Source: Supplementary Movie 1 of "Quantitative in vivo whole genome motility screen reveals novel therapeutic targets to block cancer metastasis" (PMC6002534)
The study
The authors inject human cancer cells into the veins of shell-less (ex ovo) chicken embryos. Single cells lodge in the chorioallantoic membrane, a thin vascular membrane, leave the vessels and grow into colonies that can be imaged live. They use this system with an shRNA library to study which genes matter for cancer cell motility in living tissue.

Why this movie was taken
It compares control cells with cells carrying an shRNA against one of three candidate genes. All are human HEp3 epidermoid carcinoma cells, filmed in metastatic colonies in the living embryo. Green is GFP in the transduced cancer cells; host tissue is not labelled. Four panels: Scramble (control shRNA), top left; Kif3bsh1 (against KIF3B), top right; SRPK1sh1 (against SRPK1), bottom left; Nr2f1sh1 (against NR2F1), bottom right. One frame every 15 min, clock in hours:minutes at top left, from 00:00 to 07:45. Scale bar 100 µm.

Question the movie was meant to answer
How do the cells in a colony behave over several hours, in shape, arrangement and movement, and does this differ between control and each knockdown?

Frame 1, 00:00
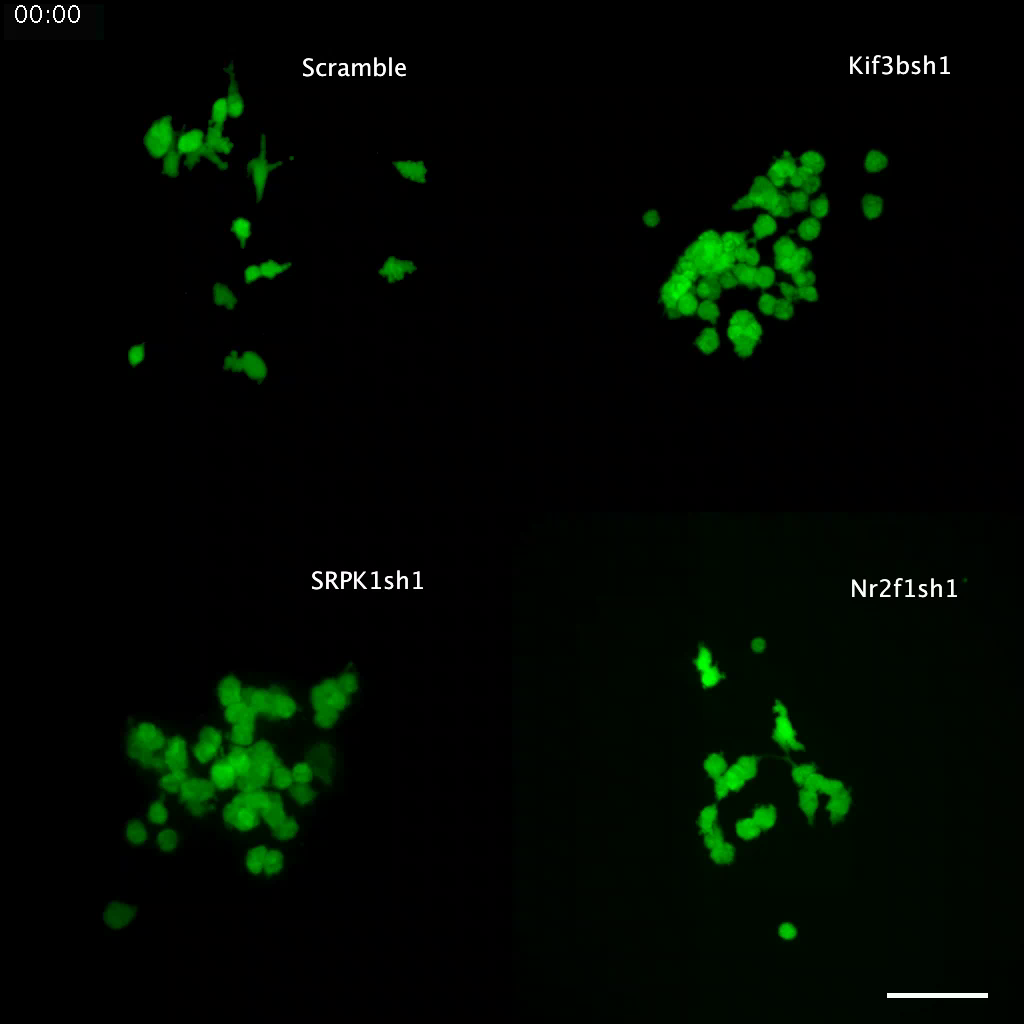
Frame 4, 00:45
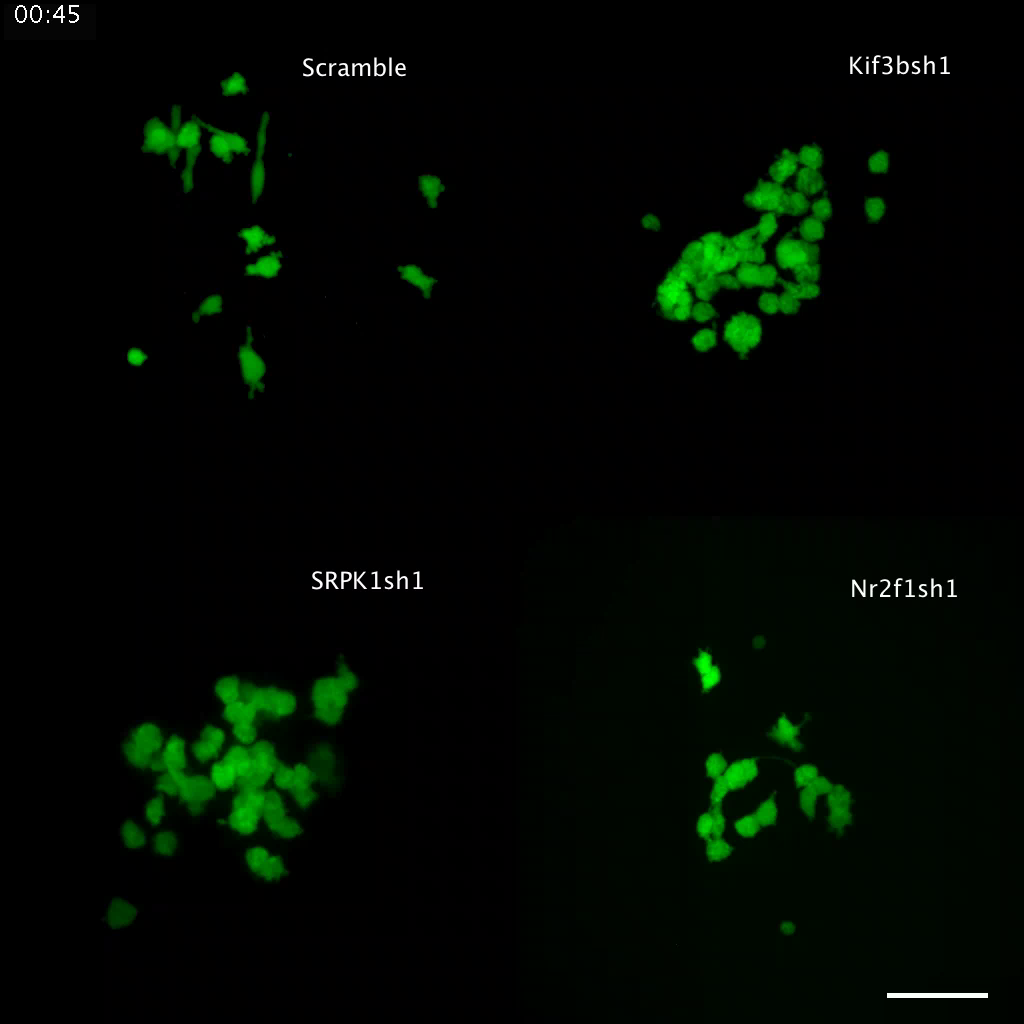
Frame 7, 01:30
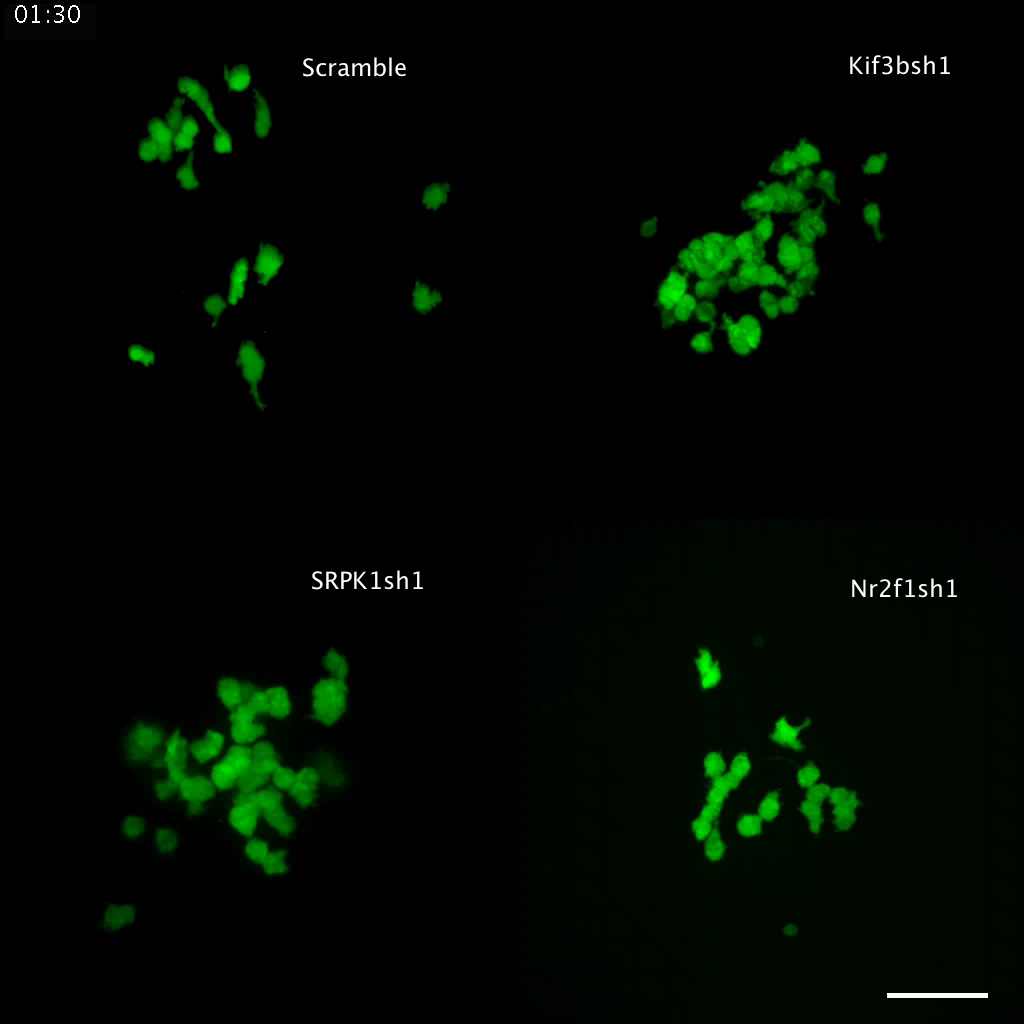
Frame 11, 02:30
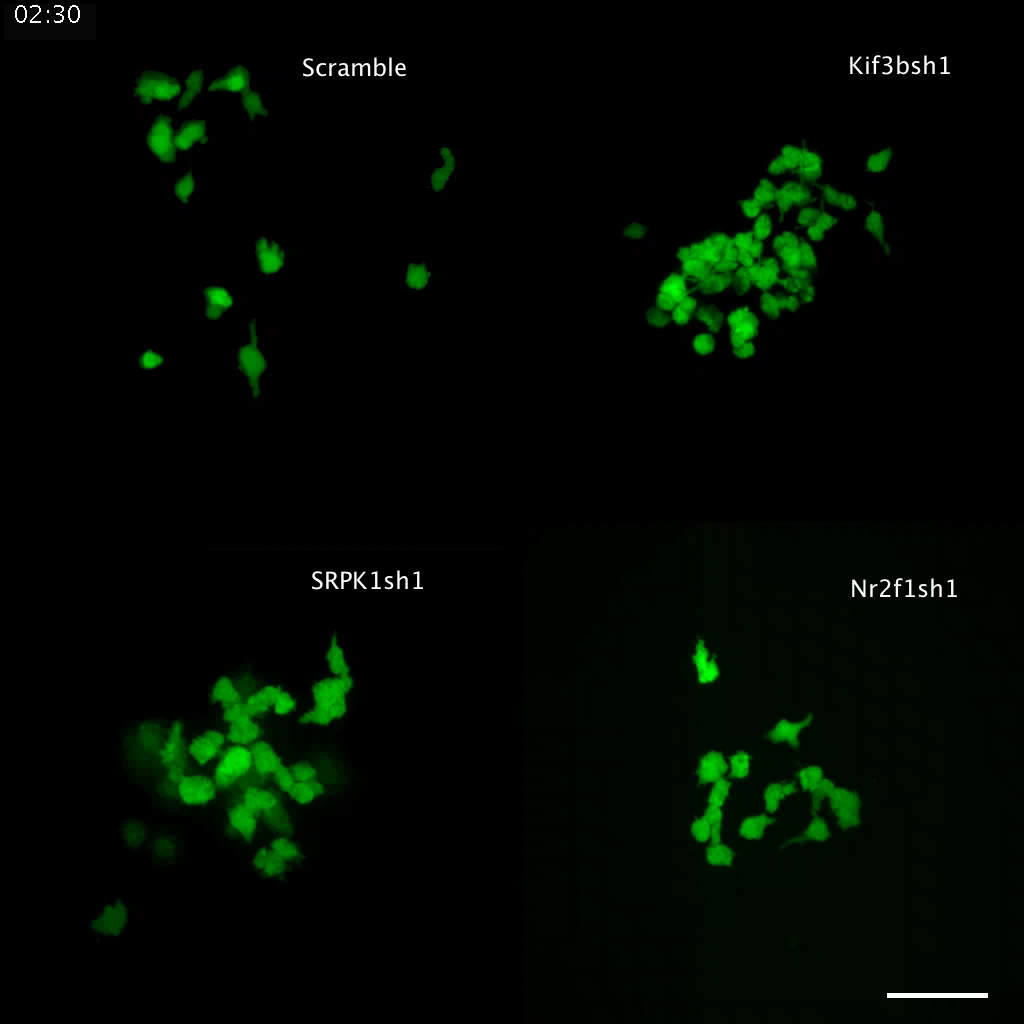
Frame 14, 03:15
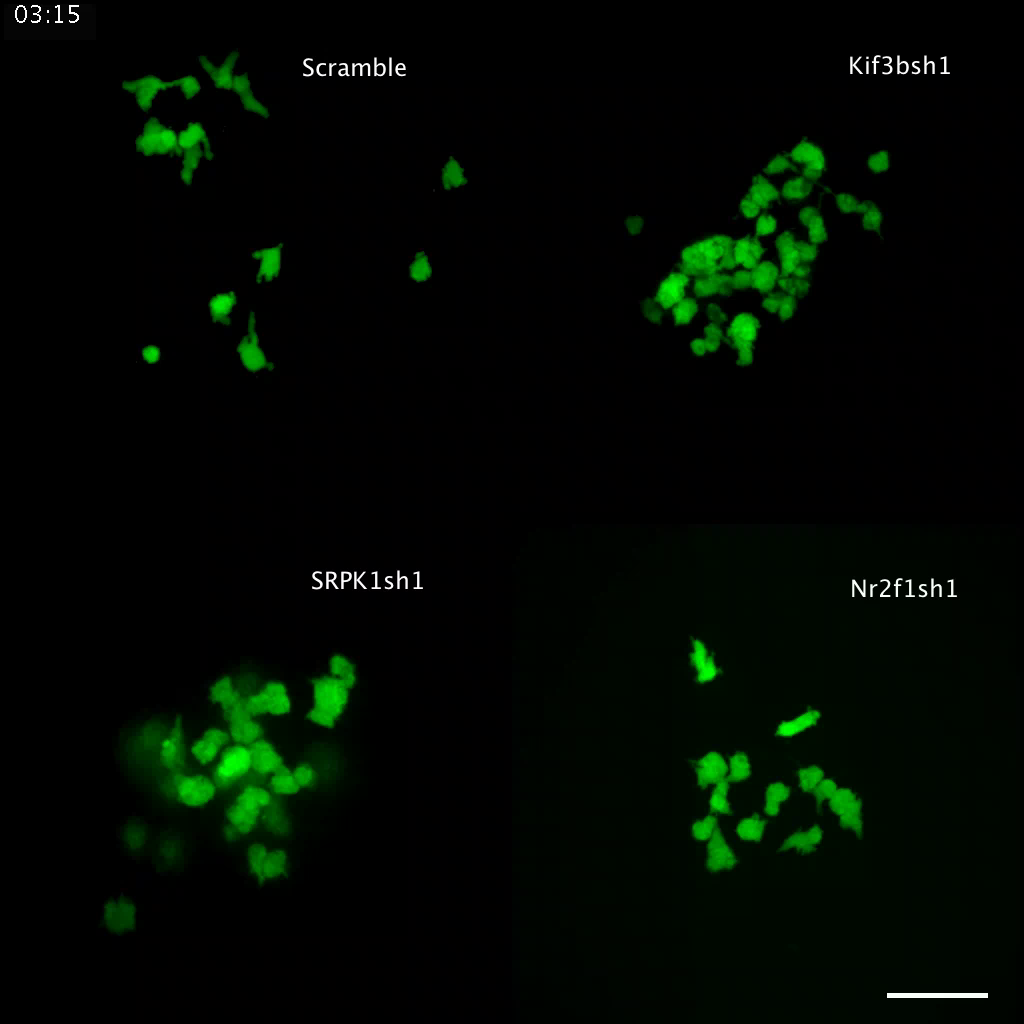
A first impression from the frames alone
An isolated NR2F1-knockdown cell becomes a stable spindle but barely moves in nearly eight hours. Frames: this cell touches no labelled neighbour. It starts with a lobed outline and becomes a smoother, narrow spindle, clearest from about 05:00, yet its centre stays within roughly 10 µm. The notes do not follow it. It separates having an elongated shape from travelling, in a cell that neither crowding nor contact with labelled sisters can hold back. Inference: the cell may polarise its shape but have two balanced ends, fail to release adhesions, or be confined in a host structure such as a capillary.

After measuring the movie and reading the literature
Lone knockdown cell reshapes but stays in place
One isolated human cancer cell with NR2F1 knocked down slims from a two-lobed shape into a narrow spindle while shifting only 10 to 16 µm in nearly eight hours, but both of the long-shaped control cells that could be followed in the same movie also stayed nearly in place, so this cannot be credited to the missing gene.

The test that matters came out against the proposed reading. If NR2F1 loss uncoupled long shape from travel, long-shaped control cells should travel. In equal windows of 2 h 45 min, 2 of 2 elongated control cells stayed nearly in place (maximum excursions 9.0 µm, and 7.7-22.4 µm), as did 2 of 2 isolated elongated NR2F1-knockdown objects (5.7-13.7 and 10.5-21.8 µm). The sample is four objects in one movie and the windows overlap, so this shows that the behaviour is not unique to the knockdown; it does not show equal frequency. The focal cell is the stillest of the four, and the controls are imperfect matches in size and isolation.

The observation itself is real. One object, 36-70 µm from its nearest labelled neighbour throughout, goes from a two-lobed outline to a narrow spindle. Its median aspect ratio rises from 1.8 to 2.7, and its centre moves 10.7 µm net and 15.8 µm at most, at any threshold tried. Colony drift is 2 µm or less and no frames repeat. The spindle lasts under three hours. Before that, in frames 16-20, a side lobe grows and is lost, so the cell is active. Because the stack was registered, position is relative to the colony.

Whether this is one cell is not settled. The early waist and an area above several single objects suggest a possible pair, while the second isolated object is about as large and no separation occurs.

The most likely account is an ordinary slow cell changing shape in place. A capillary or collagen bundle could hold it; neither is labelled, and the side lobe argues against a tight tube in frames 17-19. Balanced ends and failed adhesion release are untested. In Movie 2, the only other movie with this knockdown, the two spindle cells followed changed shape and relocated, on rough tracks.

The paper already reports lower velocity and displacement and more protrusions in NR2F1 knockdown, with slower wound closure in vitro. Its reviewers were told that some knockdown cells move faster but less directionally at tumour edges. It does not set shape against displacement. A later glioblastoma study states that shape asymmetry alone cannot account for directional persistence and ties travel to force alignment. What is left as new is one more example, with no demonstrated link to the gene.

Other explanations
1. Confinement by a capillary or guidance by a collagen bundle, regardless of NR2F1: about 22%. For: long axis steady at about 14-21 degrees in frames 21-32. Against: side lobe across that axis in frames 17-19. Cannot be run: no vessel or collagen channel in this movie. Fig. 3 shows HEp3 cells among both, but for scramble and KIF3B only. 
2. Two touching cells that realign or overlap: about 12%. For: two lobes and waist, area above several single objects. Against: never separates in 32 frames; area matches the other isolated object. Cannot be settled without a nuclear label. 
3. NR2F1-specific uncoupling of shape polarity from travel (balanced ends or failed adhesion release): about 5%. For: shape and travel dissociate here. Against: 2 of 2 elongated controls do the same; NR2F1 cells in Movie 2 relocate. Adhesion, Golgi and rescue tests cannot be run. 
4. Registration or projection hides movement in depth or with the tissue: about 3%. For: no host landmark. Against: object stays bright and the colony is steady.

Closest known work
Nearest: PMC6002534 (source, opened): same cells and movie; lower displacement and more protrusions after NR2F1 knockdown. Left over: a single object's aspect ratio set against its displacement, without gene dependence. 
PMC13606977 (passages opened): glioblastoma cells show similar protrusive activity but different travel because forces align or cancel; it also states that shape asymmetry alone cannot account for directional persistence. Same general idea; differs in cell type, 2D substrates and a modelled force measure. 
PMC6551637 (passages opened): authors' summary of the screen; nothing on shape against displacement in passages read. 
PMC4063227 (passages opened): COUP-TFI/NR2F1 overexpression raises MCF-7 motility; gain of function, in vitro. 
PMC8963884 and PMC6980736 (search openings only): stable polarisation for persistent movement; protrusion dynamics model.

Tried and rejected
Threshold effect: rejected, four thresholds agree. Duplicate frames: rejected. Colony drift: 2 px or less. First control tracks had misplaced seeds and were discarded, then redone. Two right-hand control tracks merge on meeting and the larger lower control merges near frame 19, so they are cut at frames 15 and 17. A third NR2F1 spindle was attached to other cells (median area 2204 px) and is not counted. An elongated SRPK1 object in Movie 2 is a round cell plus a thin one and its centroid moves about 42 px, so it is not used. My earlier statement that area favours one cell was too strong and is withdrawn. Absolute comparison with Fig. 2 was not used: the focal net is about 0.04 x 10^-2 µm/s, against a plotted NR2F1sh1 mean of roughly 1.3 read by eye, which would mean about 360 µm in 7.75 h, more than this panel shows.

